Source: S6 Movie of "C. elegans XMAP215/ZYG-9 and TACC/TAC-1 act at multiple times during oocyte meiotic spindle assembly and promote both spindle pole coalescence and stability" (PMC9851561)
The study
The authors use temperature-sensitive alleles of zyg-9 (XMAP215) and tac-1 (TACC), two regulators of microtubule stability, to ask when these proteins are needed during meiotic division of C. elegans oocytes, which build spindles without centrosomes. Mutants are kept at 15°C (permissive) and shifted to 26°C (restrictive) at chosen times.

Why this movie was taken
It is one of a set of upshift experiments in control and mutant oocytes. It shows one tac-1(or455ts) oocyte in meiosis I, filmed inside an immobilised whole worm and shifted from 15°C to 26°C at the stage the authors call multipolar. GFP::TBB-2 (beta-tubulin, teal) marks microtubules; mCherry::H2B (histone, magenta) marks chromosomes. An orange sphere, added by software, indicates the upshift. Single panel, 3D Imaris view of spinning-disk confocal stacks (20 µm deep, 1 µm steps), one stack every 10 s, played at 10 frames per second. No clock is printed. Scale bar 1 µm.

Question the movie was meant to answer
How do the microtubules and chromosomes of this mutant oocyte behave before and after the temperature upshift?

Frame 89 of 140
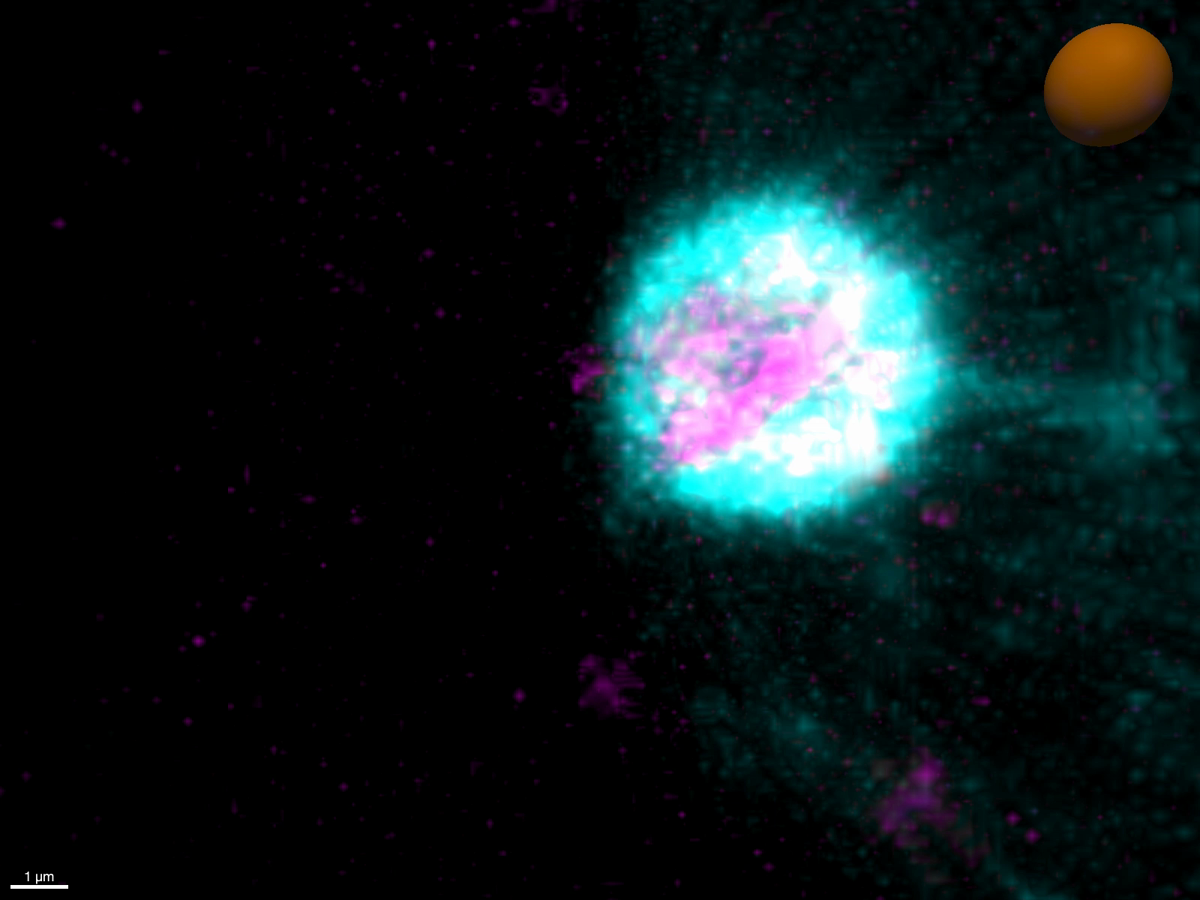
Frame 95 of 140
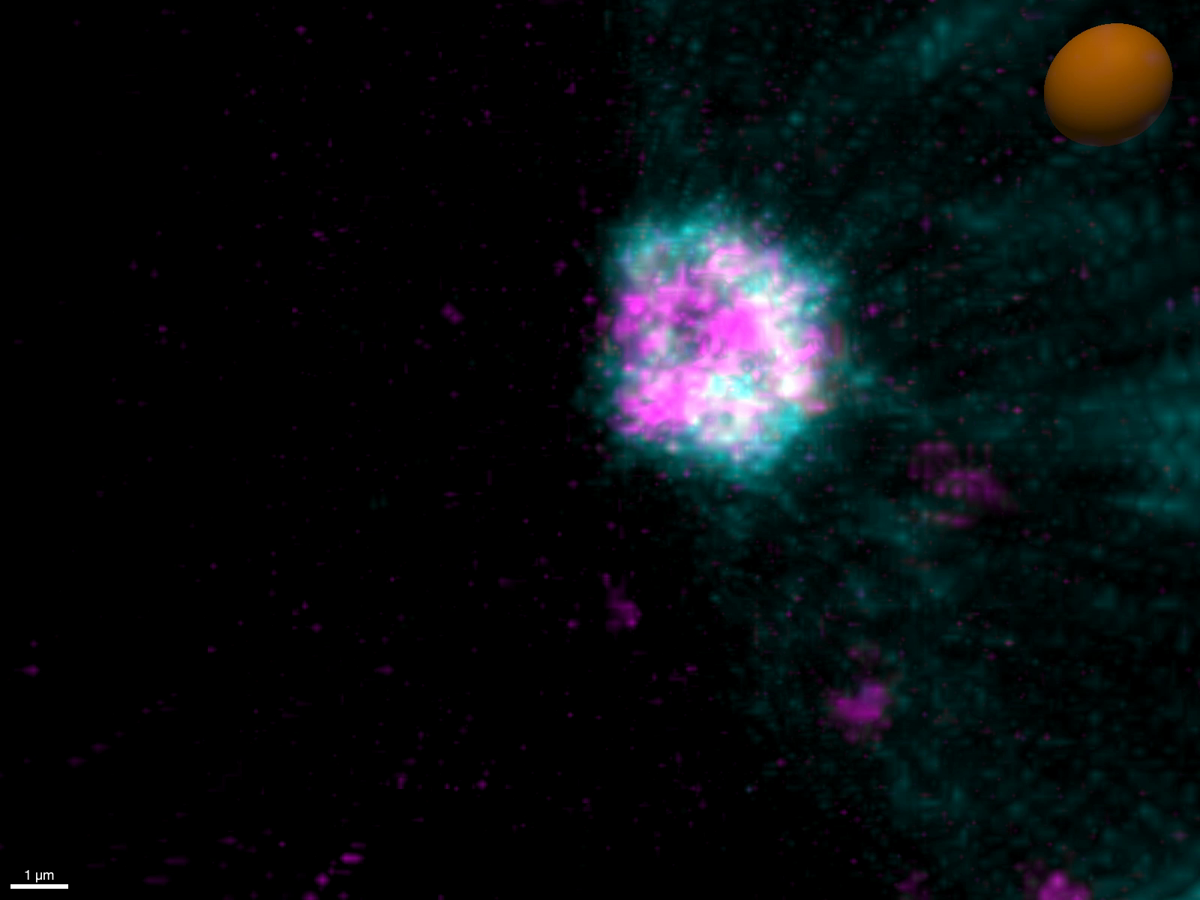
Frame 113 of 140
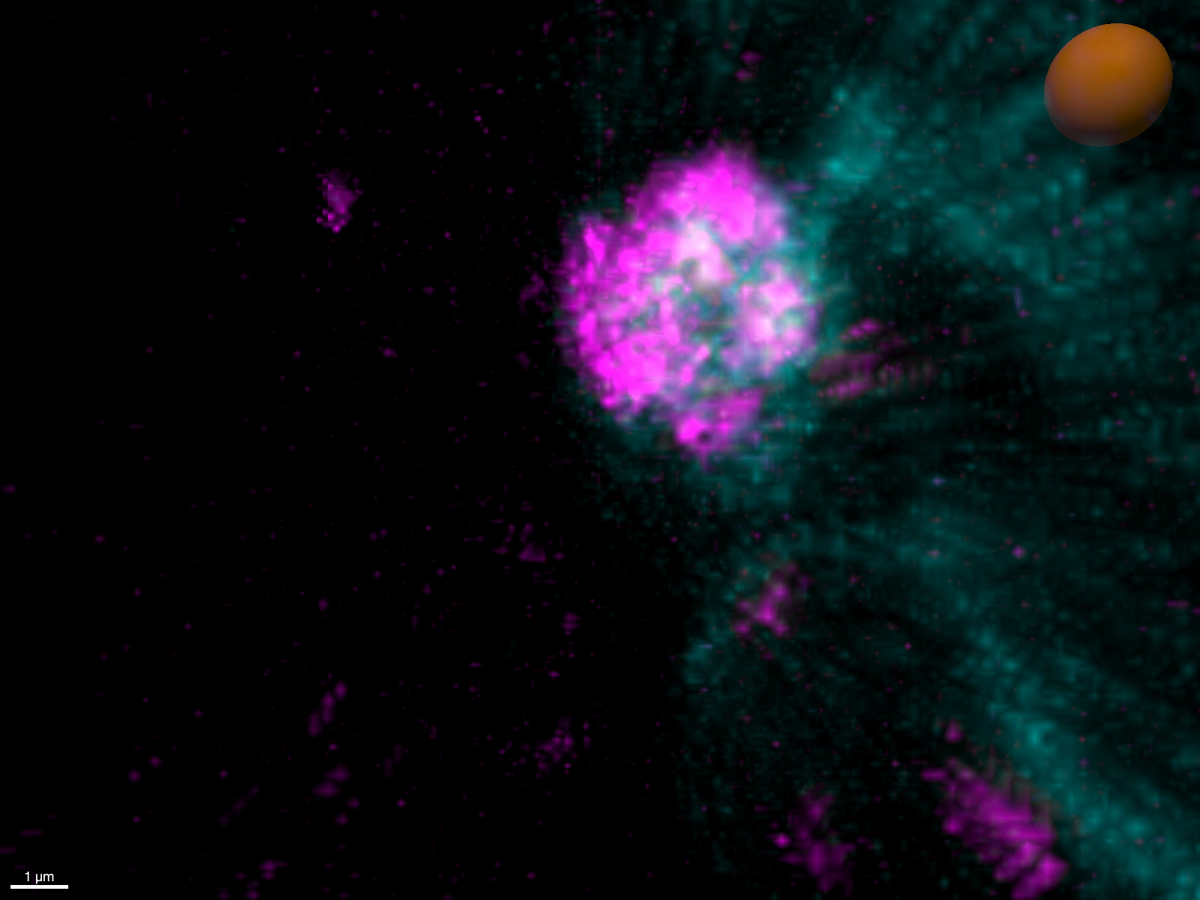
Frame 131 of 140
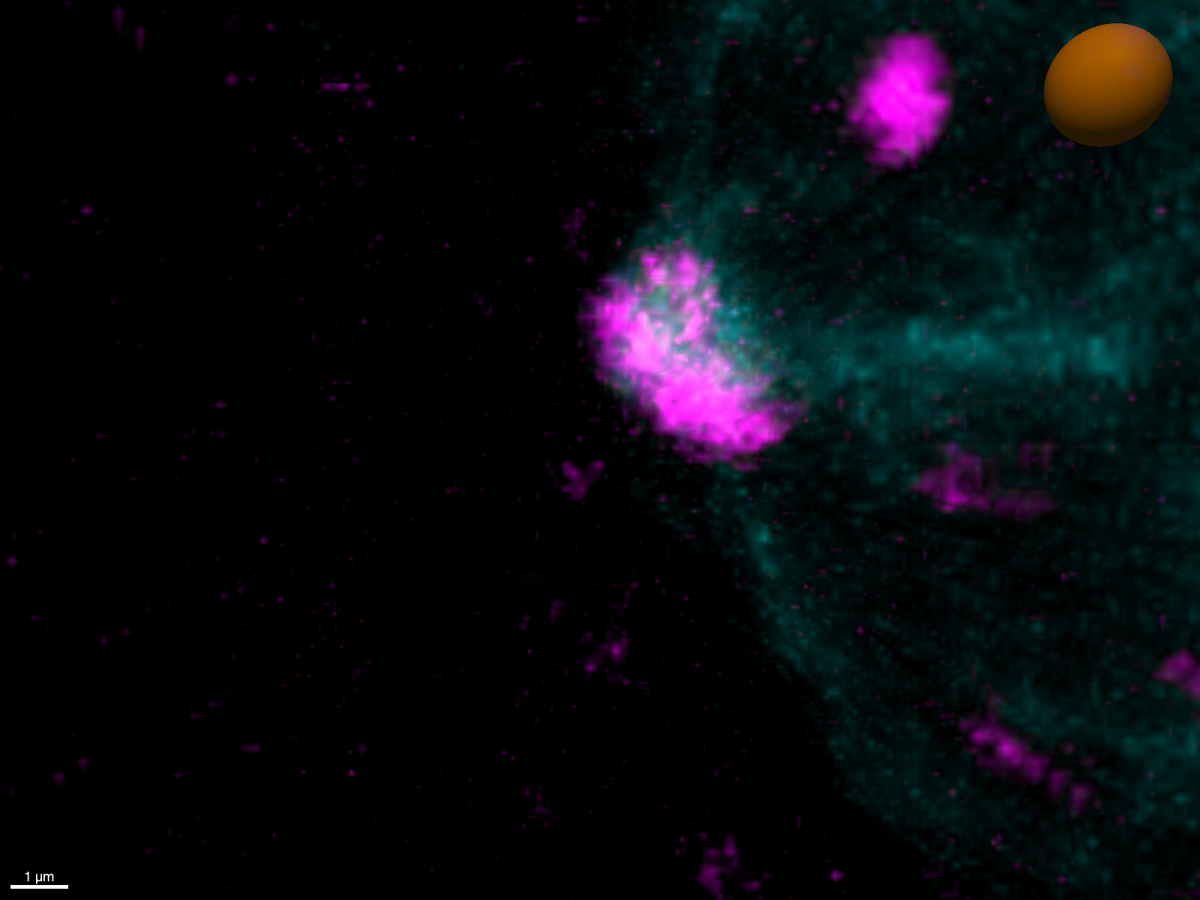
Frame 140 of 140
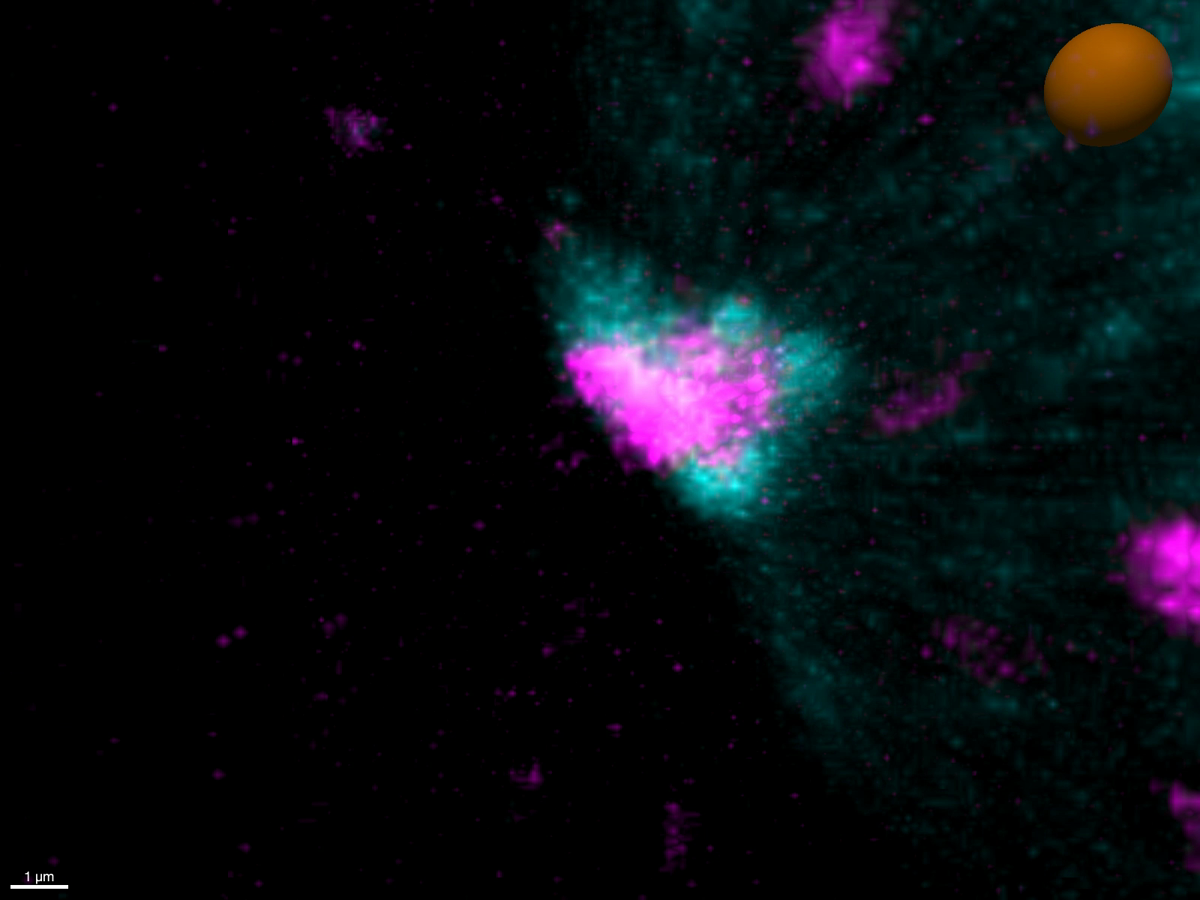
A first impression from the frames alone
Two unequal chromosome layers with tubulin between them may be a narrow, incompletely separated anaphase. Seen: at frames 124-132 a compact, bright outer histone band is accompanied by a looser inner arm. GFP::TBB-2 lies in the gap at frame 128, and the layers are joined at one end. They overlap at frame 136, and at frame 140 a compact edge band and a dimmer inward group can again be distinguished. Recurrence in the same relative order makes a single accidental overlap less likely. Inference: these may be two homologue sets held together by one or more unresolved bivalents, giving a hinged V-shape. A tilted chromosome ring remains a close alternative.

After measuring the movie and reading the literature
Two chromosome groups barely part in mutant egg
In one warmed tac-1 mutant egg, the chromosomes end the first division as two touching groups about 2 micrometres apart with microtubules between them, a picture the paper already prints for this same egg.

What cannot be tested comes first. Whether the two chromosome layers are homologue sets, and whether anything ties them together, needs the raw stack, kinetochore or membrane markers and chromosome counts. None is available, and everything below concerns one oocyte.

C. elegans oocytes normally pull homologues into two parallel plates with microtubules between them; in the upshifted control they reach 8.3 um apart. In this tac-1 oocyte the picture described by the first reader is real. At frame 128, on 5 of 7 lines across the outer band, histone falls from 244-253 to 45-91 and rises to 155-225, and tubulin is highest in the gap on all five. The layers are about 2 um apart at one end and have no valley at the other: a V in this view. A valley is found in 12 of 12 frames from 124 to 135, is lost at 136 and is clear again at 138-139. The inner arm is not a passing nucleus.

The interpretation survives only in part. For a short anaphase: tubulin is enriched in the gap on 32 of 41 valley lines in 124-135, and the authors chose this configuration as their 'End of MI' frame, which their methods define as after separation. Against it: valleys of the same width are already common in frames 100-117, so nothing measurable opens at 124. That result keeps an unseparated ring alive (0.25), as does the paper's count of 3 of 12 such oocytes with one set. Unequal brightness proves little, because the control shows 0.57-0.69. The hinge of unresolved bivalents is a guess.

The last frames probably belong to the next division. Tubulin appears around the inner group, and at the rim of the mass rises from 25-33 to 55 by frame 140, as at meiosis II onset in S24, at a plausible delay. The change is gradual; at 138 the gap is still bright on most lines.

The V was seen in 0 of 5 other movies. The four mutants measured reached about 3.3-5.3 um, less than the one control; these are single oocytes in projection.

The source paper already contains the finding: Fig 2D prints this oocyte, Fig 2J counts one-set, unequal and lagging outcomes, and S3 and S5 Figs show relatives. Fig 4 stops before anaphase. Earlier RNAi work reports the same family of failures.

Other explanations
1. Tilted ring or hollow clump that never separated (0.25). For: ring-like outline with valleys and gap tubulin from frame 100; no increase of separation; 3 of 12 upshifted tac-1 oocytes are scored as one set. Against: the two lowest lines at 128 show no second layer, the layers differ in compactness, and only the inner group gains most of the new tubulin shell.
2. Neighbouring nucleus as the inner arm (<0.05). Those nuclei remain separately visible at upper right in frames 127-129.
3. Equal sets that only look unequal (0.4 for the inequality alone). The equal-looking control S3 also displays a ratio of 0.57-0.69 when its sets are well apart.
4. Late parting pushed by a membrane furrow, as described in cls-2 oocytes (0.05-0.1). No membrane marker, so untested.

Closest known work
Nearest: PMC9851561 (opened; the source). Same oocyte, same configuration printed, outcome classes counted; what is left is only the hinge or tether wording, which this movie cannot test.
- PMC7328010 (opened): ZYG-9 RNAi gives three masses in 10 of 20 oocytes, two in 7, none in 3, with similar defects after TAC-1 RNAi. Differs: RNAi; no hinged pair in the passages read.
- PMC7571700 (opened): late chromosome parting in cls-2 oocytes always goes with a furrow. Differs: other gene, membrane marked.
- PMC9757581 (opened): acute ZYG-9 loss splits poles, mainly in metaphase-arrested spindles.
- PMC10775986 (not opened; abstract): crosslinkers prevent anaphase spindle bending. A lead only.

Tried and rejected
- Free-angle search for the deepest valley: unspecific; single clumpy masses also gave dips.
- Valley frequency as evidence for a new event at frame 124: rejected, since it is as high in frames 100-117.
- Inner/outer histone ratio as proof of unequal segregation: rejected, since control S3 displays 0.57-0.69.
- Positive control of the profile: it finds clear valleys at S3 frame 96 (8-54 between peaks above 230) but none at 100-104, where the sets lie beyond its 3.5 um limit.
- My earlier statement that all four mutant movies were abnormal by eye: withdrawn and replaced by measured distances; S8 parts into two recognisable sets.

